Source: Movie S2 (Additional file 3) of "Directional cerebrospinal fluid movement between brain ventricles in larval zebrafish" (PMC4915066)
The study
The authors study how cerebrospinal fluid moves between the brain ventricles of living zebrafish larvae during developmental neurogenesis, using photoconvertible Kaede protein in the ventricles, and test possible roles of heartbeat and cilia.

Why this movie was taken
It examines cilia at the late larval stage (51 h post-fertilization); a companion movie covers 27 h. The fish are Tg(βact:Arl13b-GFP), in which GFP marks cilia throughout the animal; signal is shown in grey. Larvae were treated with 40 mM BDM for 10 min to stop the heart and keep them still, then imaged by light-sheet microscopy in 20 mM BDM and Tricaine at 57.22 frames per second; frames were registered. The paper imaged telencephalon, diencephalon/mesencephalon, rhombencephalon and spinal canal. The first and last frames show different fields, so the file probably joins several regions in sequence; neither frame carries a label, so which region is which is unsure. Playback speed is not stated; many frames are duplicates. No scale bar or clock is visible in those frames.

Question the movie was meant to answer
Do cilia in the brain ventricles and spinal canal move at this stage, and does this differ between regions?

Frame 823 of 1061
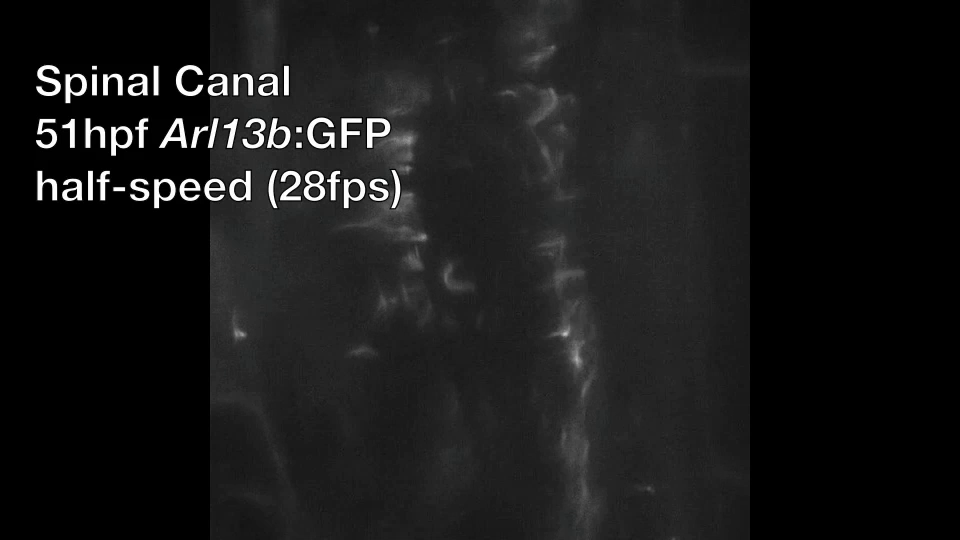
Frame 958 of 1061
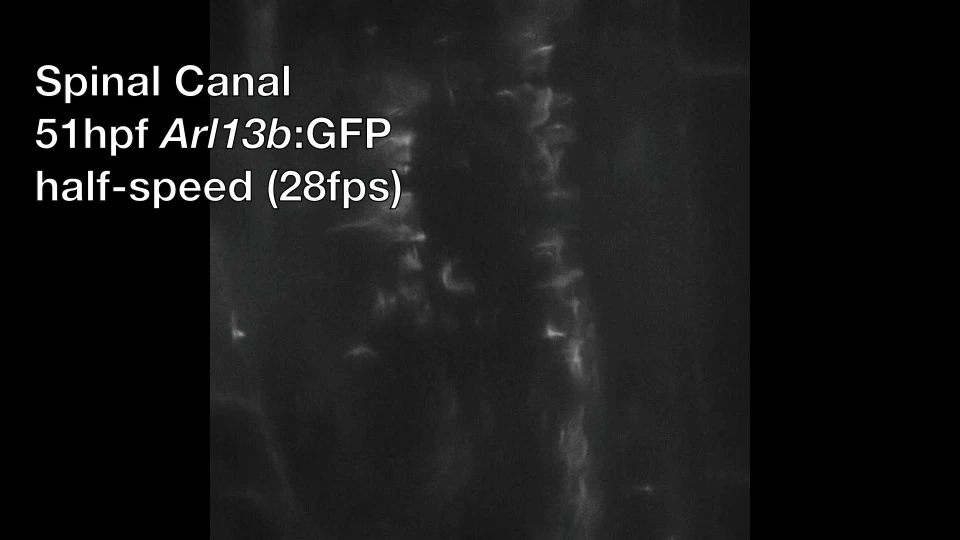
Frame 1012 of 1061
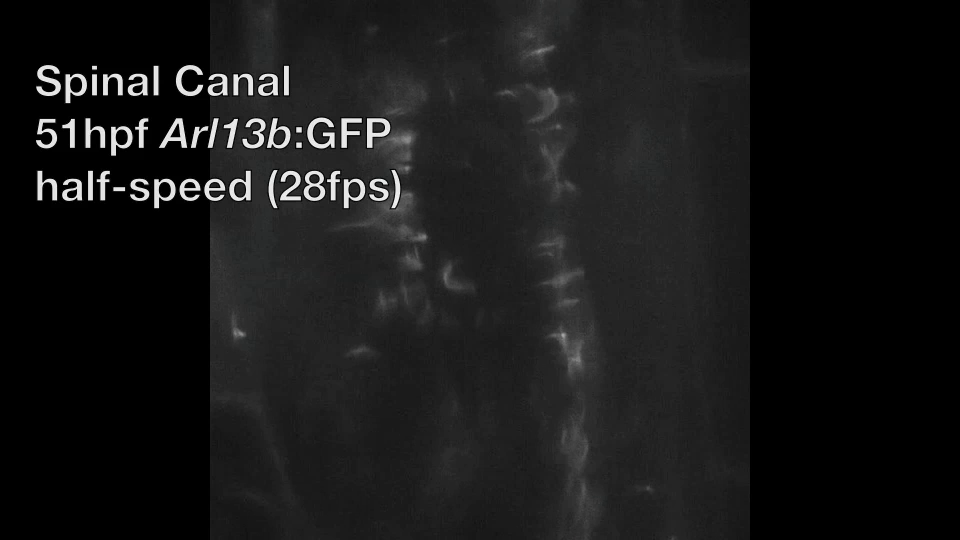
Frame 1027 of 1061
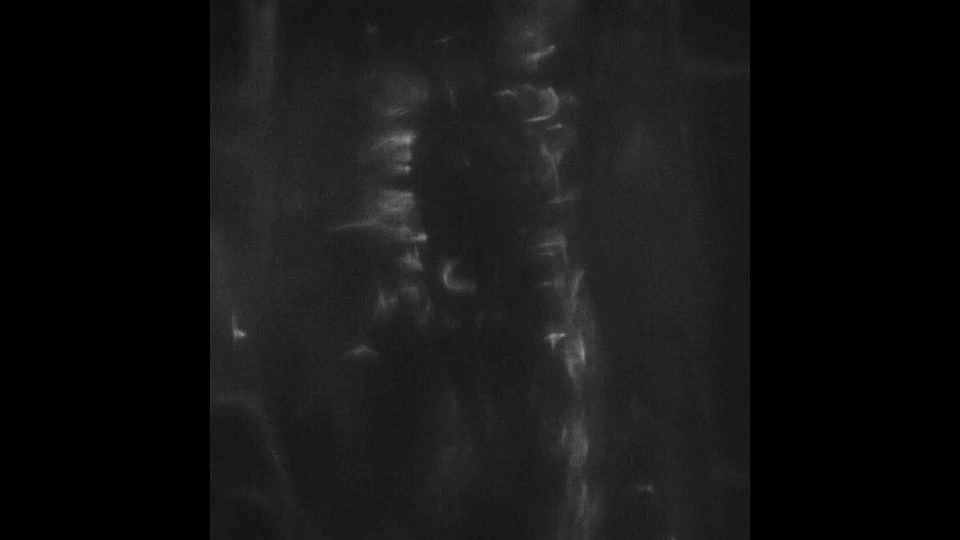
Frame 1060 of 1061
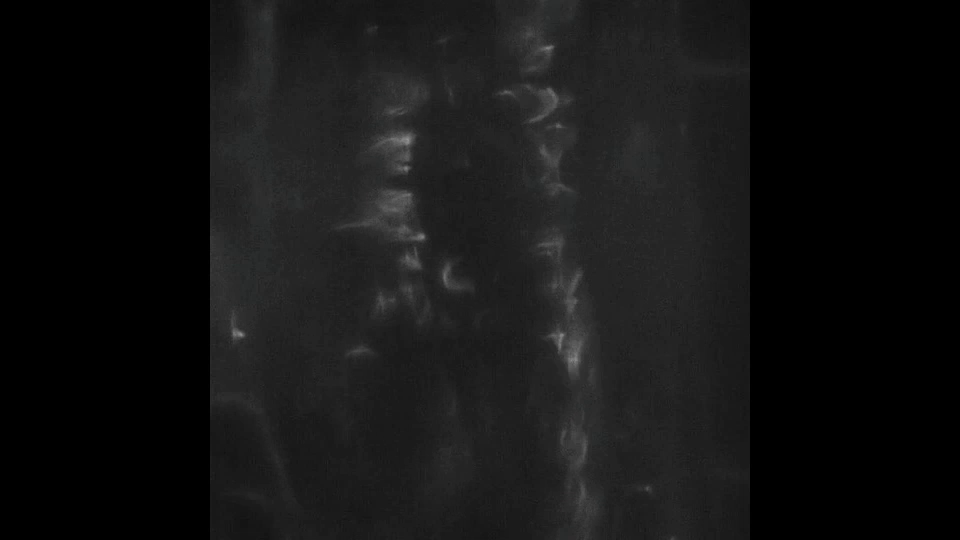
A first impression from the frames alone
Beating and nearly still cilia segregate into two facing rows. The frames show one row cycling through hooks, triangles, C shapes and waves until the end. The stacked fans, long streak and crescent of the opposite row keep their shapes in all uncovered views. Both rows sit in one field, with the same drug, exposure and registration, so drug failure or tissue drift cannot easily explain the contrast. Other work reports more motile cilia ventrally than dorsally in the 30 h canal (PMC6989091). Whether these rows are opposite canal walls, different cell types, or canal versus a structure outside it is inference.

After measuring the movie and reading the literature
One cilia row beats, the other barely
In one spinal canal field of a 51-hour zebrafish, 12 of 19 bright cilia structures in one row moved against 1 of 14 in a second row about 20 micrometres away, and it is unknown whether the still row belongs to the canal at all.

What the movie cannot test comes first. There is no lumen dye, wall marker, z-stack or faster recording, so whether the two rows are opposite canal walls is unknown. The companion movie has no comparable two-row view. Everything below is one field in one fish.

The contrast itself is real. The field shakes sideways by about 0.8 px SD at 12.5 Hz, equally in isolated spots on both sides, which makes still cilia flicker. After I removed the shake and split the rows into bright structures, 12 of 19 on the right moved against 1 of 14 on the left in the final text-free frames. Over the full segment it was 14 of 19 against 1 of 9 in the part of the left row never covered by text. Isolated still structures gave 0 of 3.

It is not clean segregation. One left fan plainly beats, near 19 Hz apparent. Its neighbour has a weak 7.8 Hz peak, so may move slightly. At least 5 of 19 right structures stay still. The upper left fans were judged from about a third of a second. My control in dim rhombencephalon cilia was not decisive, with 23% of pixels over threshold despite a low median.

Fast beating blurred into steady fans is unlikely: simulated cilia looked still only near the camera rate, above the roughly 45 Hz published at 30 hpf. That is a simulation, with unknown exposure. Soft focus may still hide small movements.

The left row's identity is inference. By an approximate scale from Fig. 5f, the rows lie 19-22 um apart, about twice the canal width at 30 hpf. The right band is about 11 um wide, with still rungs on one side and beating cilia on the other, so it may be the whole canal. I put the left row beside the canal at about 50% and an opposite wall at about 35%; its one beating cilium favours the latter.

The source paper says "a subset of spinal canal cilia beat". Fig. 5d plots motile cilia only, and Fig. 5f crops the right row, leaving out the left. The supplement has no cilia data.

Ventral planes are already known to move more than dorsal ones at 24 hpf and 30 hpf, while both walls have motile cilia at 3 dpf. What remains new is a single in-between example with unidentified surfaces.

One technical caution: 38 Hz beating would alias to about 19 Hz at 57 fps, and the 12.5 Hz shake lies within the plotted 51 hpf range. Whether either affected the published counts was not tested.

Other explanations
1. Opposite walls of one wide or obliquely cut canal (first reader's lead), about 35%. For: facing rows, dark strip, a beating member in the left row, known ventral excess at 24-30 hpf. Against: gap about twice the 30 hpf width; dorsal and ventral not marked.
2. Left fans beat too fast to resolve, about 5% for most of the row. For: filled, soft fans resemble motion blur. Against: in a simulated sweep, 8-50 Hz gave CV 0.11-0.70 with full exposure, still cilium 0.036; only about 55-60 Hz looked still. Published cilia reach about 45 Hz at 30 hpf. The simulation assumes a 25-degree planar sweep and unknown exposure; real high-speed data were not available.
3. Defocus or small amplitude hides some motion, about 20%, can add to any other. The left fans are soft and one has a weak 7.8 Hz peak; but the equally soft neighbour shows clear beating.
4. Shake, drift or BDM: shake is real but common to the field and was removed; a whole-field drug effect cannot by itself separate rows. Different sensitivity of two cilia types to BDM is untested.

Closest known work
PMC6143598 (opened at selected passages), nearest: same Arl13b-GFP line, 24 hpf, ventral planes show more ciliary motion than dorsal. Differs in age and in known position.
PMC6989091 (opened at selected passages): 30 hpf, motile ventral cilia about four times the dorsal, median 38 Hz, canal 8.9 um.
PMC10617989 (opened at selected passages): 3 dpf, motile cilia on both dorsal and ventral walls.
PMC4915066 (source): a subset beats.
PMC7170879 and PMC5717339: seen in search, not opened.
Left as new: one uncropped 51 hpf field with an uneven distribution, walls unidentified.

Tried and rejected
Raw variance as motility: inflated by the 12.5 Hz shake. The 12.5 Hz peak as the still row's beat: isolated structures across the field move identically. Fast-beat blur: unlikely by simulation only. Upper left fans over the whole segment: covered by text, so judged from 17 frames only. Cross-segment shake comparison: crashed after five segments; residual motion there may include beating or drift. Rhombencephalon as a clean negative control: too dim to be decisive.

